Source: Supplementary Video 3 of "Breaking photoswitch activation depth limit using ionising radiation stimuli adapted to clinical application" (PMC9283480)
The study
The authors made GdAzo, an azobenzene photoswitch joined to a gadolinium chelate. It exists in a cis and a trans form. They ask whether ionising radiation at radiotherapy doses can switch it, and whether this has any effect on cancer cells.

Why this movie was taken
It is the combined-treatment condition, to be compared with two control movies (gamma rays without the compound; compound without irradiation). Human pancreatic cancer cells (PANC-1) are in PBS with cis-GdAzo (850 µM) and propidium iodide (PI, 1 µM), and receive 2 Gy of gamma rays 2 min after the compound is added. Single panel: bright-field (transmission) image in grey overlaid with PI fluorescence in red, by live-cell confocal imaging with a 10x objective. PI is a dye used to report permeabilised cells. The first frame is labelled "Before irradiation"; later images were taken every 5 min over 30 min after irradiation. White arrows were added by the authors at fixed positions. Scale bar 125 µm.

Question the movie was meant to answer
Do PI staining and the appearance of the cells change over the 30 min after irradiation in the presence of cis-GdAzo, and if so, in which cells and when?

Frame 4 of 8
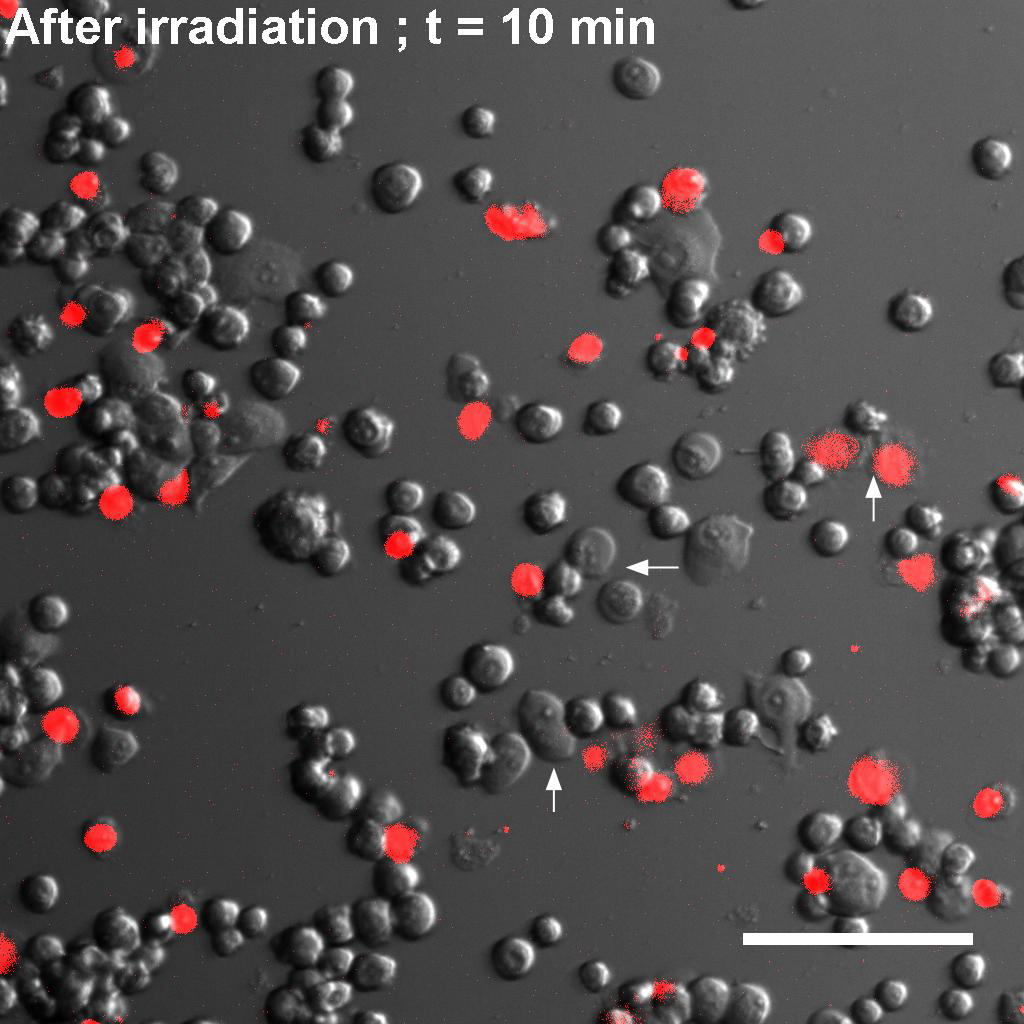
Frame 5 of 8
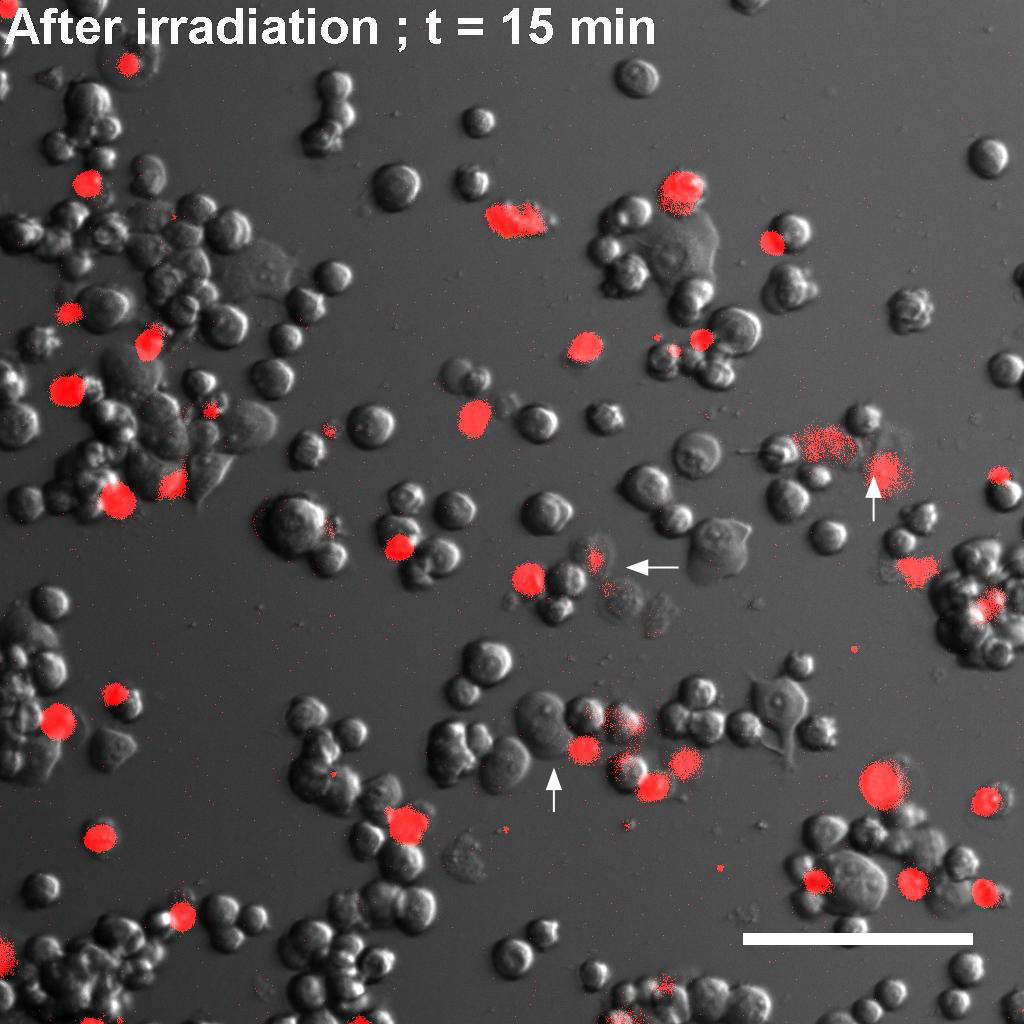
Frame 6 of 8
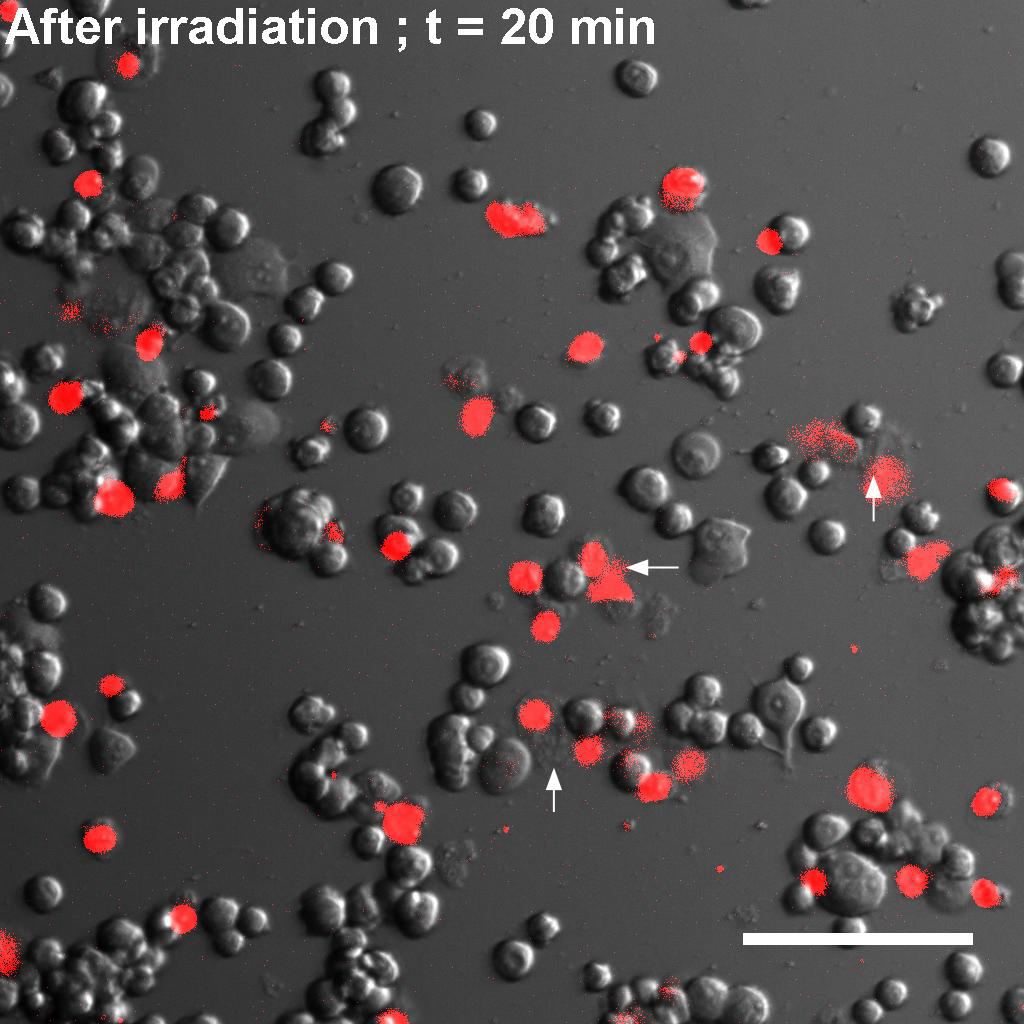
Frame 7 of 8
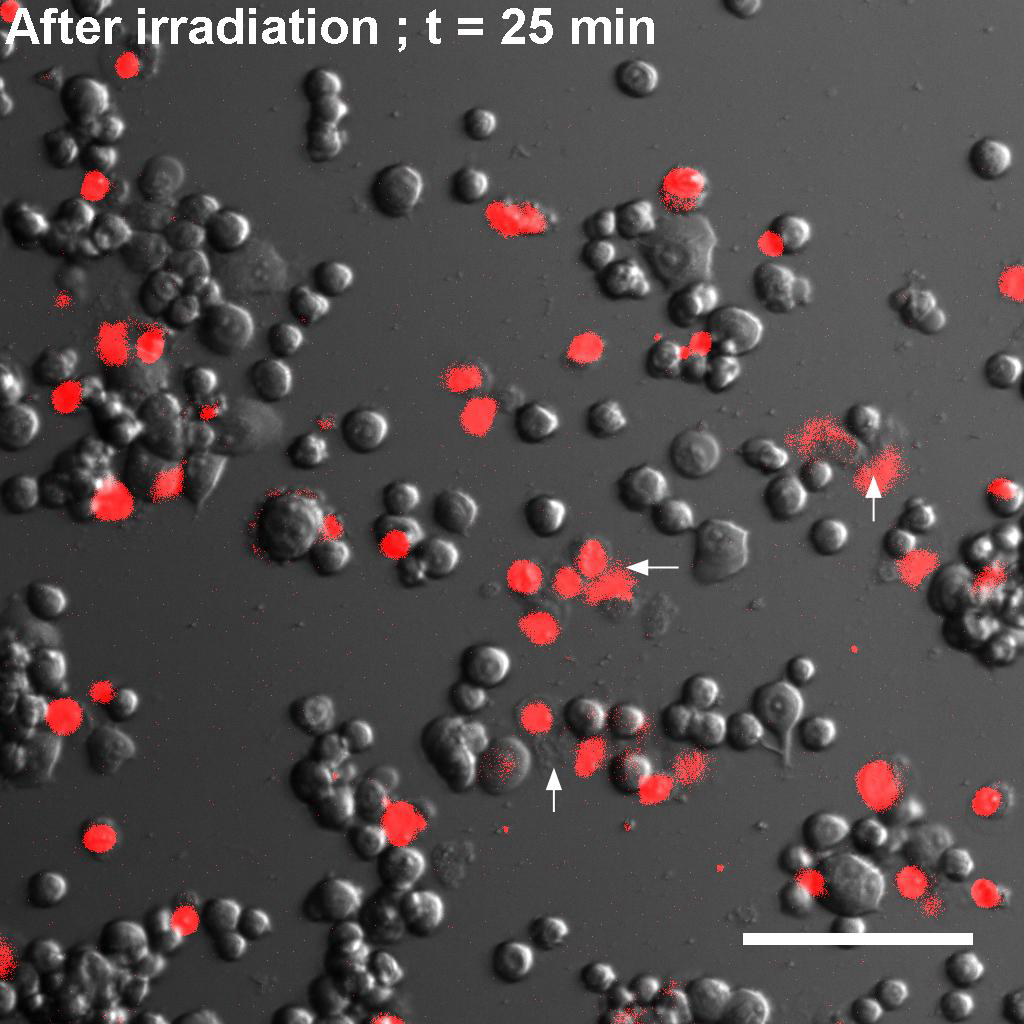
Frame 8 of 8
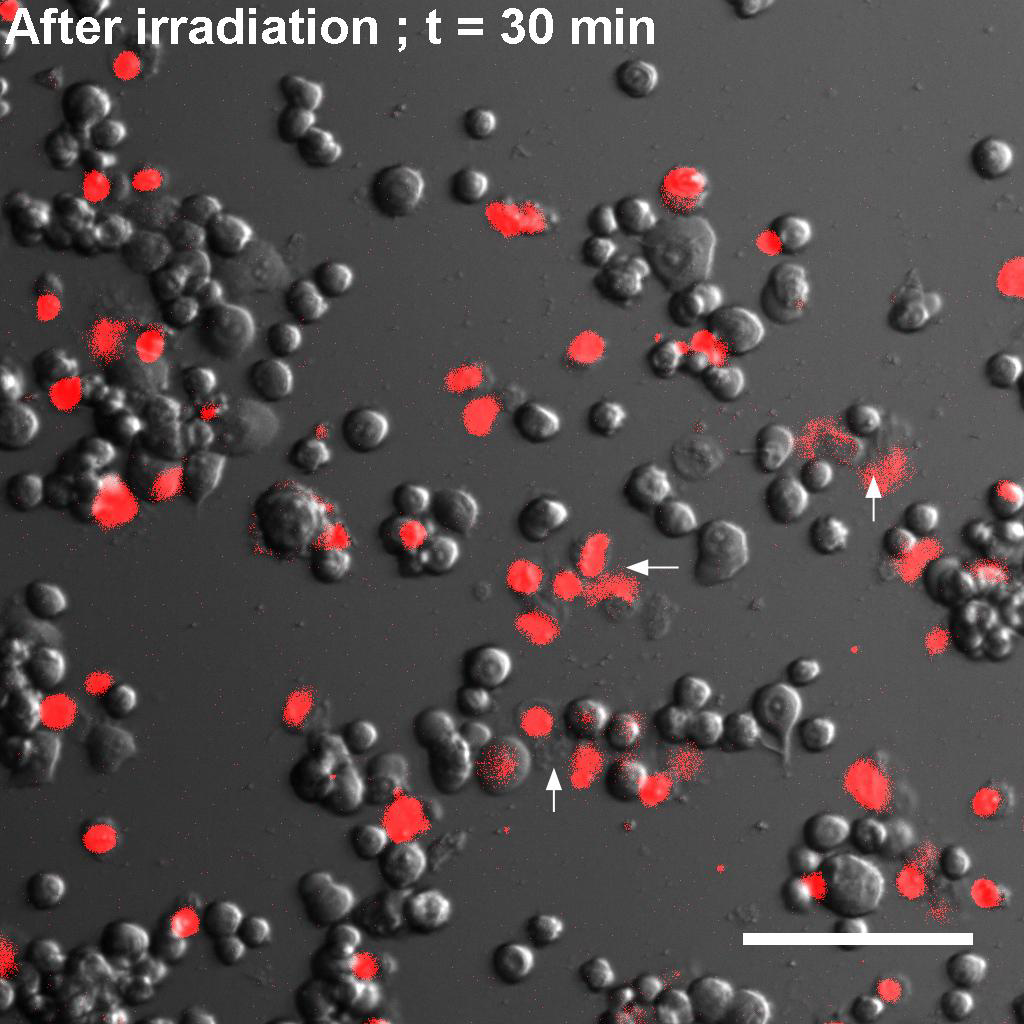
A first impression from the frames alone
Loss of optical density precedes full nuclear PI staining by minutes. Seen: the left-arrow cell is pale with a small PI patch at 15 min and has a nucleus-sized patch at 20 min; the upper-left-cluster cell is pale with specks at 20 min and filled at 25 min; the cell between the arrow groups is pale and almost PI-free at 30 min. Established: refractility depends on dry mass, and PI reports access to nucleic acids. Inference: the plasma membrane may release contents while PI entry or access to chromatin lags, or the cells may swell first. Bright-field paling could therefore be an earlier death readout than PI. The large cell left of the lower arrow gains nuclear PI while keeping its outline, so there may be two modes.

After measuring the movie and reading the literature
Some dying cells pale before dye fills in
In 5 of 13 counted bursting cancer cells the light-image contrast had dropped while the red death dye was still faint, but 8 of 13 paled and filled within the same 5-minute interval, so slow dye filling and display settings are enough to explain the order.

The decisive test cannot be run: with 5-min frames, one dye and a display-thresholded overlay, the movie times the visible filling of nuclei, not the entry of propidium iodide (PI).

When a cell's membrane fails, soluble contents leave and it becomes a faint ghost; PI then stains the DNA. The first reader proposed that paling leads full staining by minutes.

In 5 of 13 lysing cells that I counted, contrast had dropped while red was low. The clearest two are the left-arrow cell, whose contrast falls from 21.9 to 12.2 at 15 min once its neighbour is excluded and whose red rises from 320 to 1217 pixels in the next frame, and a cell the reader missed, (481,376), with 229 then 848. The other three are weaker. The round cell below the arrow never fills its lower half, and the red at its upper part may be displaced chromatin or a neighbour's. The upper-left patch lies away from the old cell centre. The cell between the arrow groups halves its contrast at 30 min with 4 red pixels, but the movie ends there.

Eight of 13 speak against a general lag: they go from unstained to filled in one interval. Five have a measured contrast drop; in three crowded ones the paling is only visual. One further cell runs the other way, gaining 784 red pixels with no contrast loss. Paling is therefore not a universal early marker, and no cell that fills is shown to lag by more than one frame. If the sample is fair, the low-PI stage lasts about two minutes, an inference with a wide range.

The simplest account is one rupture with a fast and a slow reporter. PI is 1 uM, the overlay cuts off weak signal and clips, and the optical section may miss part of a nucleus. Delayed chromatin access remains possible but untested. Drift and codec faults do not explain it.

The controls do not tie this to the combined treatment: one edge-cut speckled ghost in the compound-only movie, none of five onsets in the radiation-only movie, where PI can also rise with the outline kept.

The paper reports collapse and marks it with arrows; Figs. 7, 85, 86 and 87 give endpoints, with no order against PI. The nearest opened work, PMC6994697, already pairs a steep mass fall at rupture with PI. What remains is small: in this movie, some freshly lysed cells would be missed by PI counting for one frame.

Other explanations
1) Contents leave while PI entry or chromatin access is truly delayed (reader's idea), about 0.07. FOR: 5 of 13 low-PI ghosts. AGAINST: PI is small and should pass a lesion that releases refractile content (established knowledge); 8 of 13 show no lag. Test needed (fast imaging with a second dye) cannot be run.
2) Swelling or flattening first, rupture later, about 0.1. FOR: (595,555) and (698,453) are round and blebbed 10-15 min before paling; nanosecond-pulse necrosis follows that order (PMC3720895). AGAINST as the cause of paling: contrast is flat before a one-frame drop (32.2, 31.5, 31.1, 30.2, then 15.8), and pale cells are granular. Area was not measured.
3) Displaced, ejected or neighbour's nucleus, about 0.08 overall; likely for the round cell below the arrow, possible for the upper-left cell.
4) Drift, focus or codec fault as general cause: rejected; drift <=1.2 px, neighbours stay sharp, the straight red edge is off the 16-px codec boundary and recurs next frame.

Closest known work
Nearest: PMC6994697 (opened, passages): quantitative phase plus PI in lytic death, 3 min/frame; steep cell-mass fall at membrane rupture, death time taken from steep PI rise. Same two readouts; different agents; no minutes-long lag in the passages read. Left as new: only that some cells in this movie are sampled pale at low PI.
PMC9283480 (source, opened): collapse, no order.
PMC3720895 (opened, passages): swelling, rupture, then massive PI uptake; different trigger.
PMC6980413 (opened, passages): ruptured cells are dim, diffuse and PI-positive; caused by trypan blue.
PMC13017253 (opened, passages): PI scoring underestimates complement killing because lysed cells are lost; bulk assay, different cause.
PMC6294780 (opened, one passage): pyroptosis, PI as rupture marker; annexin V leads by 9-12 min; no contrast lead.

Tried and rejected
Automatic contrast-drop detector: 77 hits in the main movie, 11 and 74 in the controls, dominated by moving cells; used only as a candidate list, so not evidence for or against. First contrast window for the left-arrow cell was spoiled by a neighbour and replaced. Control position (600,840) was empty and a second background disc (400,560) lay on a stained cell; both discarded. (936,640) was left out of the count as its parent cell is unclear. Two PI-free cells in the radiation-only control were checked; one roughens, one spreads or defocuses; neither counted. Drift and codec explanations failed. Searches found no exact prior report, which is weak evidence.

